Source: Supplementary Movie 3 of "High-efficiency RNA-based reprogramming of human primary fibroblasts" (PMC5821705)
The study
The authors transfect human skin fibroblasts with modified mRNAs encoding reprogramming factors plus miRNA-367/302 mimics to make induced pluripotent stem cells (iPSCs), then test which cell types the iPSC lines can form.

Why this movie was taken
It is part of the in vitro differentiation tests, here for mesoderm. Cells of iPSC line IN2-4, derived from the neonatal fibroblast line FN2, were placed in suspension to form embryoid bodies (cell aggregates) and given a cardiomyocyte protocol with BMP4, activin A, bFGF, VEGF and DKK1. Filming was probably around day 14, but the day is not stated for this file. Single panel, transmitted bright-field light on a spinning disk microscope; no fluorescent marker, so grey levels show only light passing through the aggregates. The printed clock runs from 0 to 10.897 s; many file frames are repeats, with about 46 distinct images, roughly 0.24 s apart. Scale bar 100 µm.

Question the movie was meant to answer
Do aggregates from this iPSC line show any behaviour expected of the cardiomyocyte lineage, and if so, in which aggregates and when?

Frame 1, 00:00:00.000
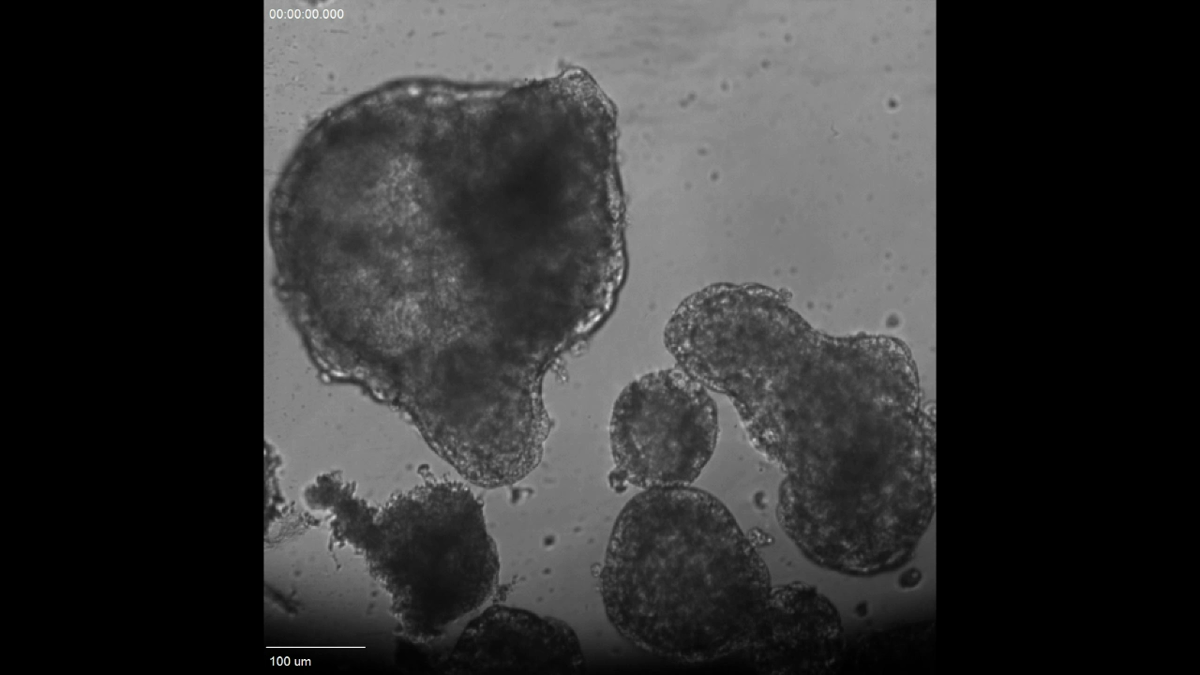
These embryoid bodies are aggregates of human iPSC descendants that the protocol pushes toward heart muscle. From other work, BMP4 and activin A, with bFGF, induce mesoderm. DKK1, given after that step, then blocks Wnt signalling and favours cardiac fate, whereas early DKK1 inhibits it (PMC2886114); VEGF supports cardiovascular progenitors. Young cardiomyocytes typically fire spontaneously. Calcium entry and release from internal stores drive actin-myosin sliding in sarcomeres, and gap junctions spread excitation so that neighbouring cells shorten together. The experiment asks whether any aggregate pulls on itself rhythmically without stimulation, a functional sign of cardiomyocytes; one image every 0.25 s should resolve beats near one per second, though with only about four images per cycle.

At this instant the aggregates are cohesive but structurally unequal. The largest, about 360 µm across, has a smooth, refractile rim, probably an epithelium-like outer layer. Inside, a light-transmitting region, perhaps thinner or fluid-filled, adjoins a dense mass, and a lobe projects from one end. Its neighbours are compact spheres or lobed bodies that probably formed by fusion. One ragged, opaque aggregate has loose cells and debris around it, suggesting poor viability. Density does not identify muscle, since thickness or dead cells also block light, and one still frame cannot show contraction. Which aggregates contain working cardiomyocytes therefore remains open.

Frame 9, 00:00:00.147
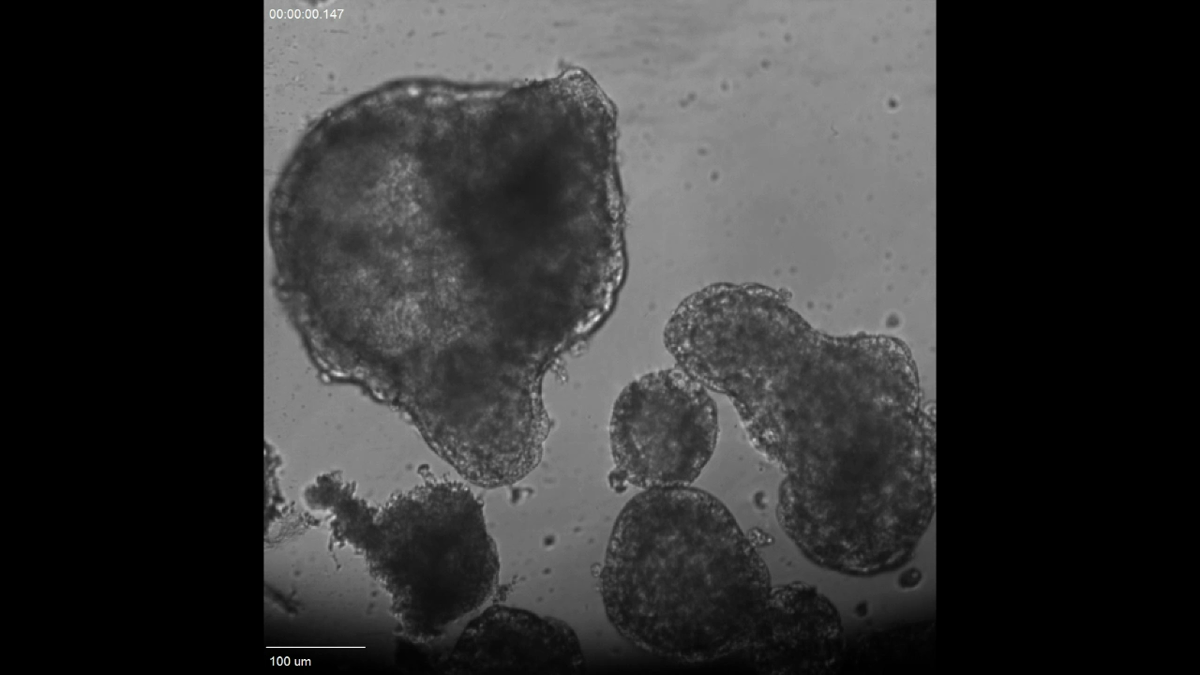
The largest embryoid body is already moving slightly. Over 0.15 s the rim beside its dense mass draws inward by about 0.5 µm, while the projecting lobe and the centre of the light-transmitting region barely shift. A local, sub-micrometre displacement this fast is more like muscle changing tension than growth or migration. Whether it is the start of a pull or part of a relaxation cannot be told from two images, so the opening shape cannot be taken as a resting baseline.

The lobed aggregate, compact spheres and ragged aggregate hold their shape to within about 0.2 µm. That stillness does not argue against cardiomyocytes in them. In single human iPSC-derived cardiomyocytes filmed elsewhere, contraction and relaxation each last roughly 0.2 to 0.6 s and rest between beats can last longer than a second (PMC3984432), so a 0.15 s interval can easily fall within a pause. Non-muscle aggregates would look the same.

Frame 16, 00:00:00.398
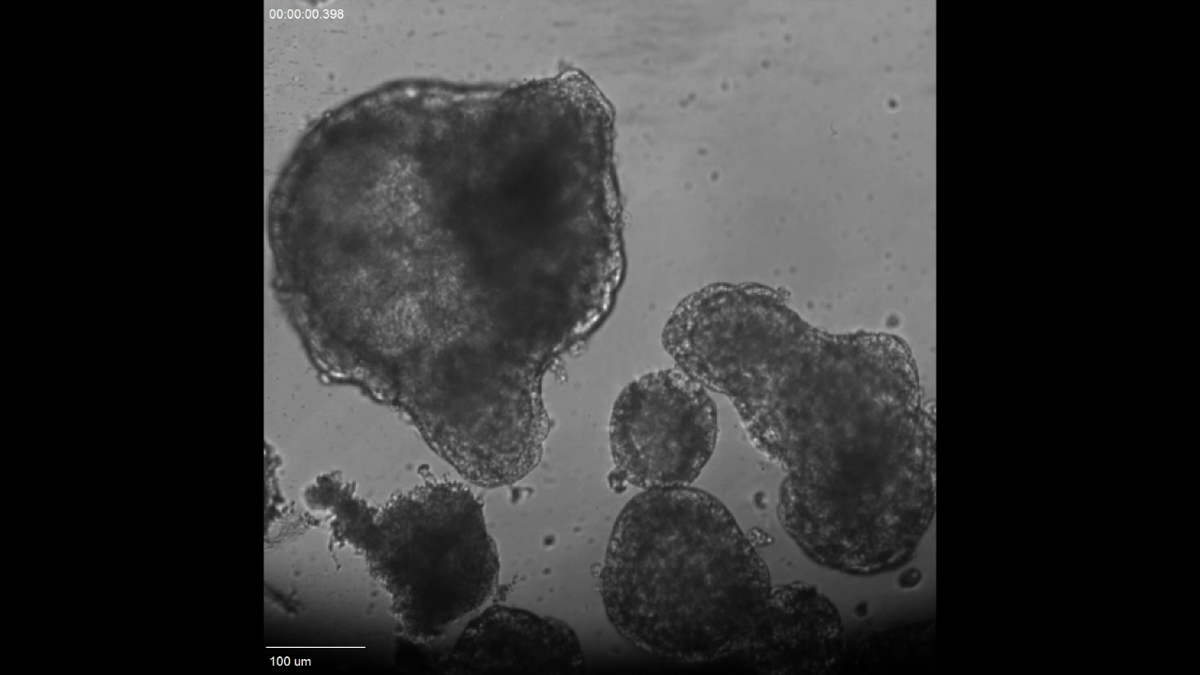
Two embryoid bodies now move at once, in different ways, which is the first sign that more than one aggregate may contain contractile tissue. In the largest, the rim and shoulder beside the dense mass move about 1.8 µm further inward in 0.25 s, continuing the slight inward movement of the previous interval, and the opposite wall around the light-transmitting region moves outward by about 1 µm. The projecting lobe and the centre of the light region stay almost in place. Because the movement was already under way, it may be recoil from a contraction that had begun before filming, though the start of a pull is not excluded.

The lobed aggregate deforms. Its shoulder rises outward by about 1.5 µm, the tip of its arm pushes outward by about 0.75 µm toward the touching small sphere, and the flank at its notch is drawn inward by almost 1 µm. One side pulled in while others bulge is what tissue of nearly constant volume does when cells inside shorten, so this is probably the first contraction caught from rest. The small sphere is nudged by only a few tenths of a micrometre, probably by contact, and the ragged aggregate stays still, so stage drift cannot explain either movement.

This speed fits muscle rather than growth or migration. Probably coupled cardiomyocytes fired together in the lobed aggregate, but return to the starting shape and repetition are needed to call it beating.

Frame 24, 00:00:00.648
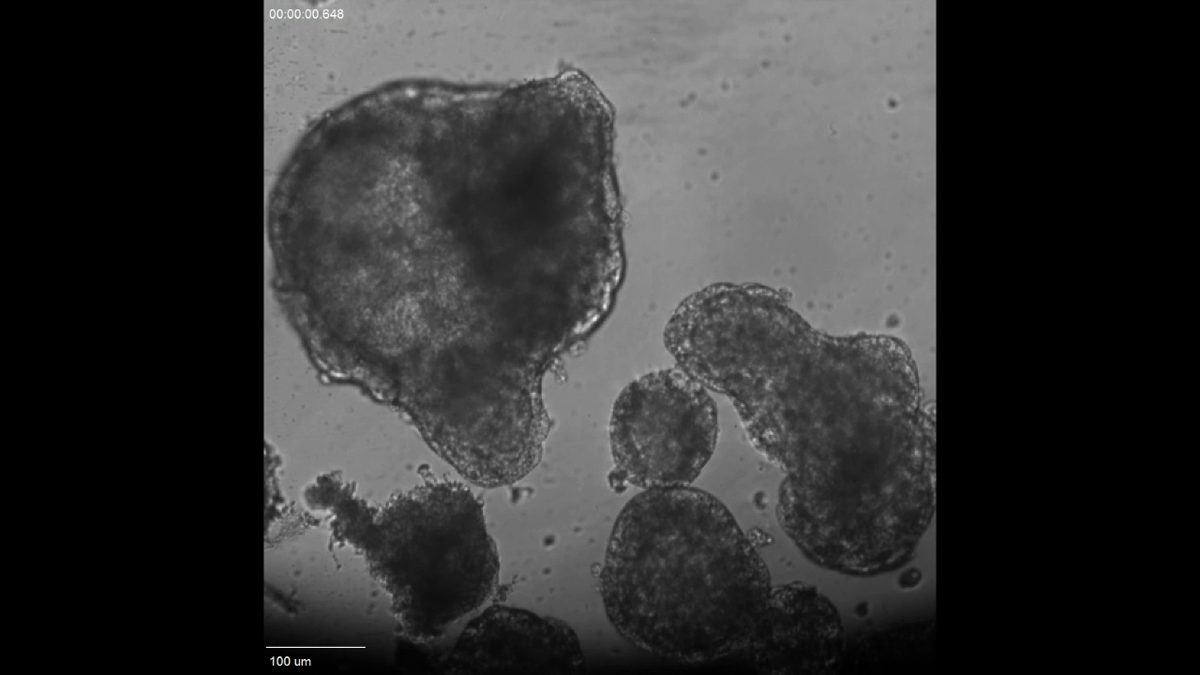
The lobed aggregate completes what is probably a beat: it springs back within 0.25 s. Its arm tip and shoulder return about 0.8 and 1.4 µm toward the main body, and the flank at the notch moves out again, leaving the aggregate within about 0.2 µm of its opening shape. A quick excursion followed by recoil to the starting form is what contraction and relaxation of muscle would produce: probably calcium is being cleared, myosin is releasing actin and stretched tissue is pulling the body back, though none of this is measured. The touching small sphere settles back with it by a few tenths of a micrometre, so it is probably pushed passively.

The largest embryoid body only creeps a further 0.2 µm inward. Its movement has stopped rather than deepened, which favours a relaxation that began before or at the start of filming. The lobed aggregate reached its extreme shape when the largest body was already back in its inward position. If both beat, this difference in timing suggests separate pacemaker cells. Repetition has not yet been seen in either.

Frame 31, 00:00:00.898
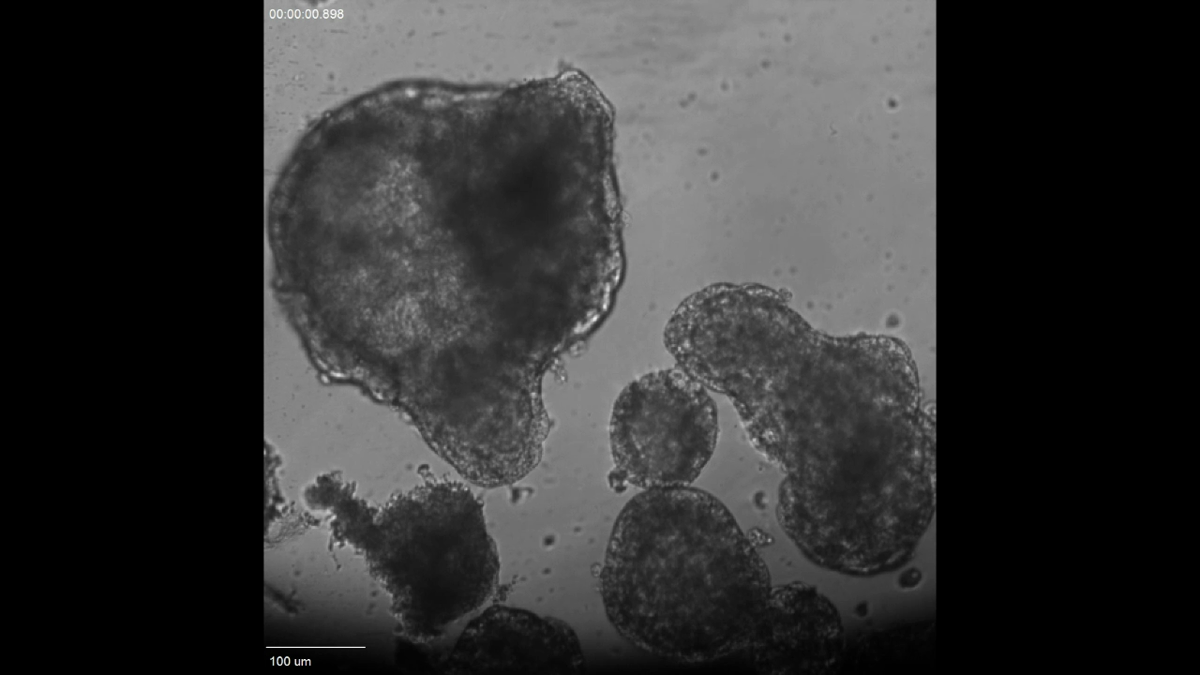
Both moving aggregates are now still, as expected of muscle between beats. The largest embryoid body has held nearly the same outline for about 0.5 s, creeping inward by less than 0.1 µm in this interval. A twitch just starting at 0.398 s should have deepened or begun to relax by now, so this hold strengthens the view that its earlier inward movement was the end of a relaxation.

The lobed aggregate loses its last 0.2 µm of displacement and sits in the shape it had at the opening. Returning to the same form on both sides of one brief excursion marks this as its resting shape and the change at 0.398 s as a probable contraction. Any muscle cells in either body are probably at rest, with calcium pumped back into stores and few myosin heads bound to actin. A second excursion in each body would show whether these are rhythms or single events.

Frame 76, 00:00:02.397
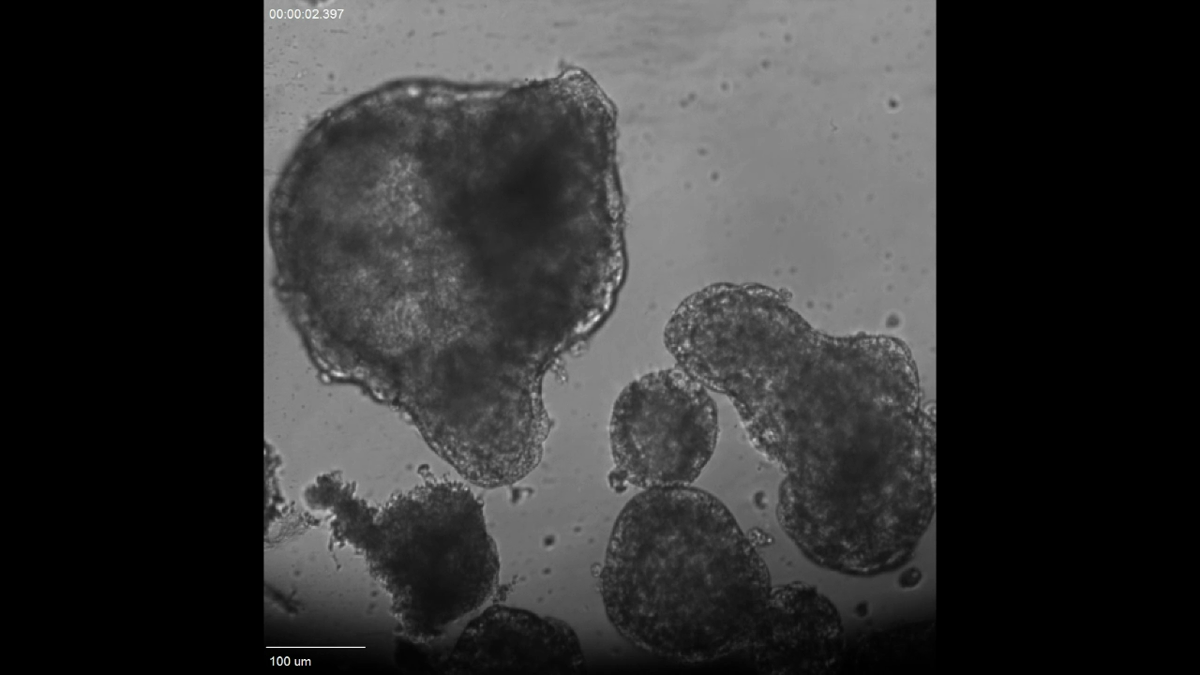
Two embryoid bodies now show the first evidence of rhythm, probably from spontaneously beating cardiomyocytes in each. In the largest, the rim and shoulder beside the dense mass move about 2.5 µm outward at 1.15 s, return by 1.40 s, rest, then are out again at 2.15 s and still out at 2.40 s. With the relaxation caught at the opening, this suggests a cycle of about 1.1 s. The inward position lasts longest, so it is probably rest. The wall on the far side, around the light-transmitting region, moves inward by about 1 µm as the rim moves out, so shortening elsewhere in the aggregate may push the rim outward.

The lobed aggregate makes a clear second excursion. Its shoulder and arm start outward at 1.40 s, reach more than 1 µm at 1.65 s while the notch flank draws in, and are back by 1.90 s. That is about 1.2 s after its first. It follows the largest body by roughly 0.4 s rather than moving with it, so separate pacemakers are likely, and a shared disturbance such as stage movement or a current is not.

The small sphere touching the arm moves by only a few tenths of a micrometre, in step with the lobed body, as if pushed. The larger sphere and the ragged aggregate show no comparable movement.

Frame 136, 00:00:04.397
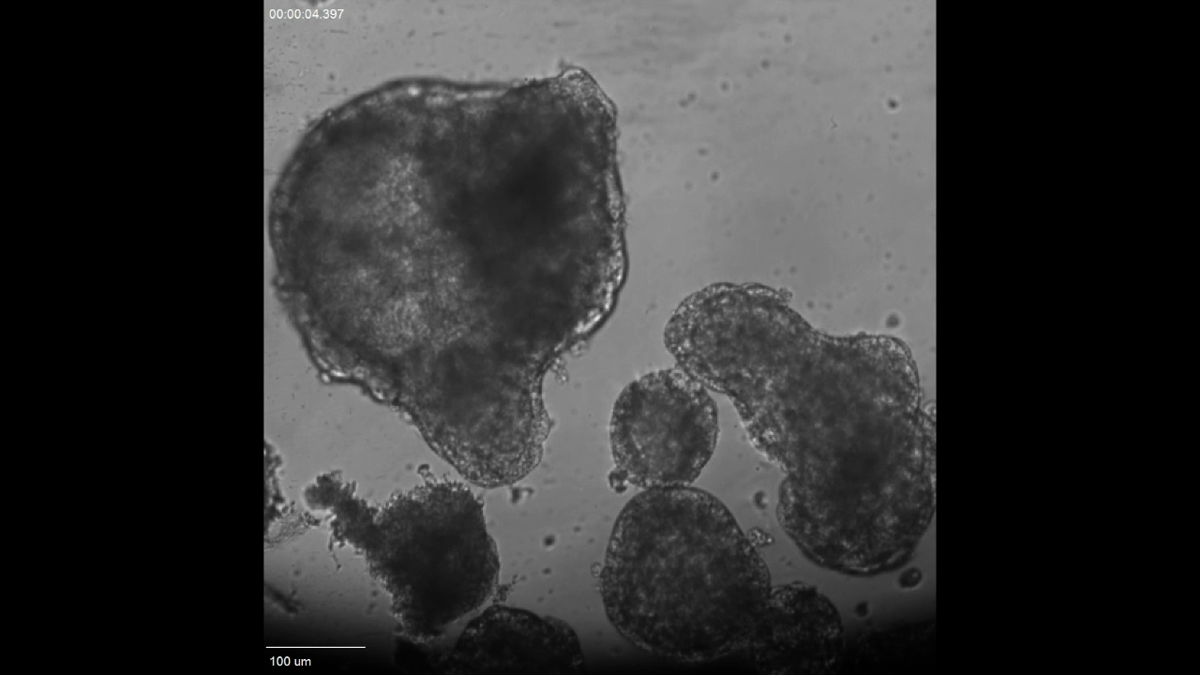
Both embryoid bodies keep steady but separate rhythms, which strengthens the case that each contains spontaneously beating cardiomyocytes. In the largest, the shoulder and rim beside the dense mass are back by 2.65 s, out at 3.40 s, inward from 3.65 to 4.15 s and out again at 4.40 s to nearly the earlier shape. With the excursion near 1.15 s, its cycle is about 1.1 s.

The lobed aggregate is out at 2.65 s and still out at 2.90 s, rests, and is out again at 3.90 s, its shoulder rising 1 to 1.7 µm while the notch flank draws in. With 0.40 and 1.65 s, its cycle is about 1.2 s. Each of its beats now comes about half a second after one in the largest body, when that body is at rest.

In both, the active phase lasts less than about 0.5 s, as expected for a twitch followed by a longer rest, and the regular timing makes passive rocking unlikely. In other human iPSC-derived cardiomyocytes, pacemaker currents and calcium release from internal stores set such rates, and gap junctions synchronise cells within a piece of tissue; probably the same happens inside each body, though neither voltage nor calcium is measured.

The small sphere is still pushed slightly by the lobed arm. The other spheres and the ragged aggregate show no beat of their own.

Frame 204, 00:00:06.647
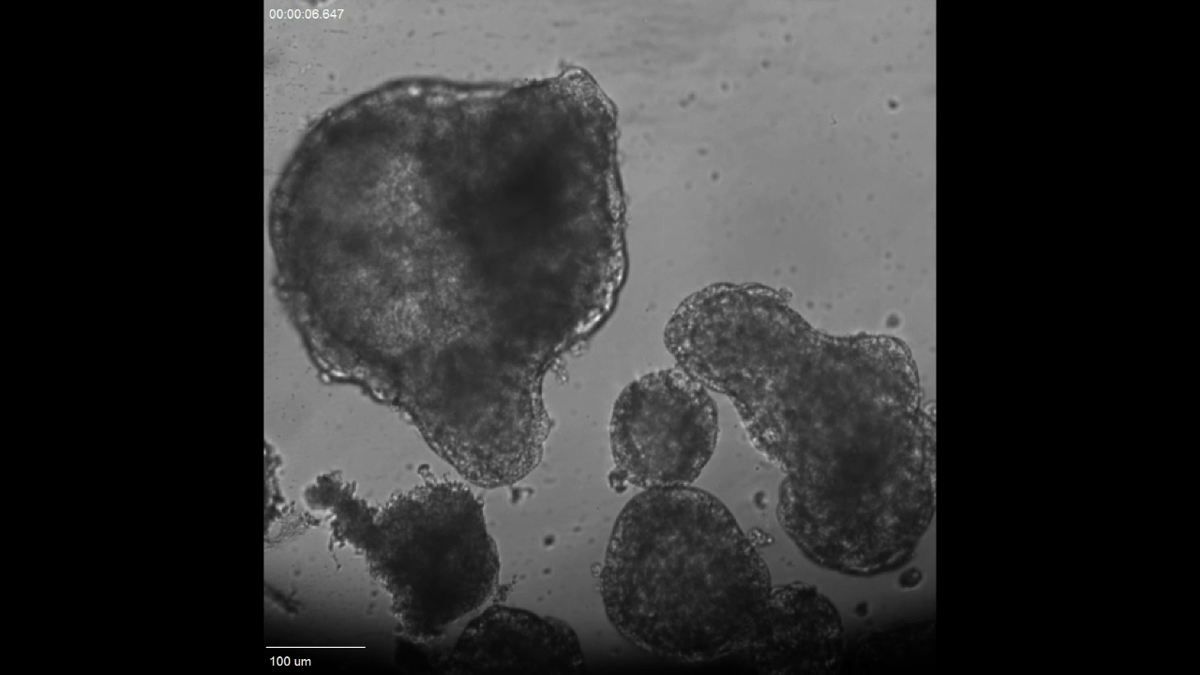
The two embryoid bodies keep beating without visible change in rate or reach, so the probable cardiomyocytes in each sustain a stable pacemaker rather than firing in an isolated burst. In the largest, the rim and shoulder beside the dense mass are still about half out at 4.65 s, inward by 4.90 s, out at 5.65 s, inward from 5.90 to 6.40 s and out again at 6.65 s. Six outward excursions since 1.15 s give a mean cycle near 1.1 s, about 55 beats per minute. The lobed aggregate moves out at 5.15 and 6.40 s; its six excursions since 0.40 s average 1.2 s apart, about 50 per minute. Both rates are close to the 58 and 66 per minute recorded from iPSC-derived cardiac aggregates in other work (PMC3984432). Gaps differ by about one sampling step, so they are not evidence of arrhythmia.

Because the lobed body is slower, its lag behind the largest body has grown from about 0.35 s to about 0.75 s. Clocks that slide past one another are independent: the two bodies are probably not electrically joined, and each is paced by its own cells.

The similar shape of each excursion suggests that much the same coupled cells are recruited each time, though calcium is not measured and their location is unknown. The small sphere moves only where the lobed body pushes it, and the ragged aggregate remains still.

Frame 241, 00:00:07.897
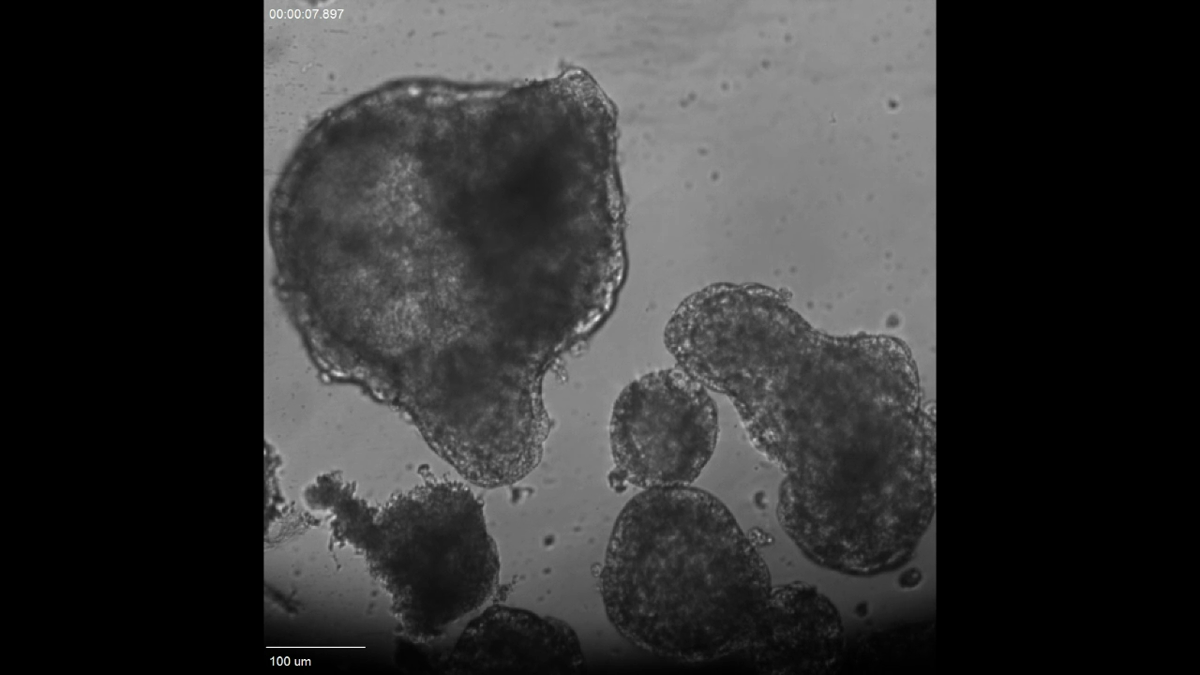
Each beating embryoid body completes another cycle at its own rate, so the probable cardiomyocytes show no sign of tiring or losing coordination. In the largest, the rim and shoulder beside the dense mass have mostly recoiled by 6.90 s, with about a third of the displacement left, and are fully inward by 7.15 s. They begin to move out again at 7.65 s, by about half a micrometre, and reach nearly the full 2 µm at 7.90 s. Catching this start and the earlier partial recoil shows that the outward phase rises quickly and falls more slowly, as muscle twitches usually do. Seven excursions average about 1.1 s apart. Returning to the same shape suggests that elastic tissue restores the resting form once the muscle relaxes.

The lobed aggregate beats at 7.65 s, its shoulder moving out about 1.6 µm, and is nearly back by 7.90 s. This beat comes about 1.25 s after its last one and now just precedes that of the largest body, having started out behind it. The changing order supports two independent pacemakers rather than one beat spreading from body to body.

The ragged aggregate and the spheres show no beat of their own. Aggregates under the same protocol probably differ in cardiac differentiation, although stillness cannot exclude weak or rarely firing cardiomyocytes.

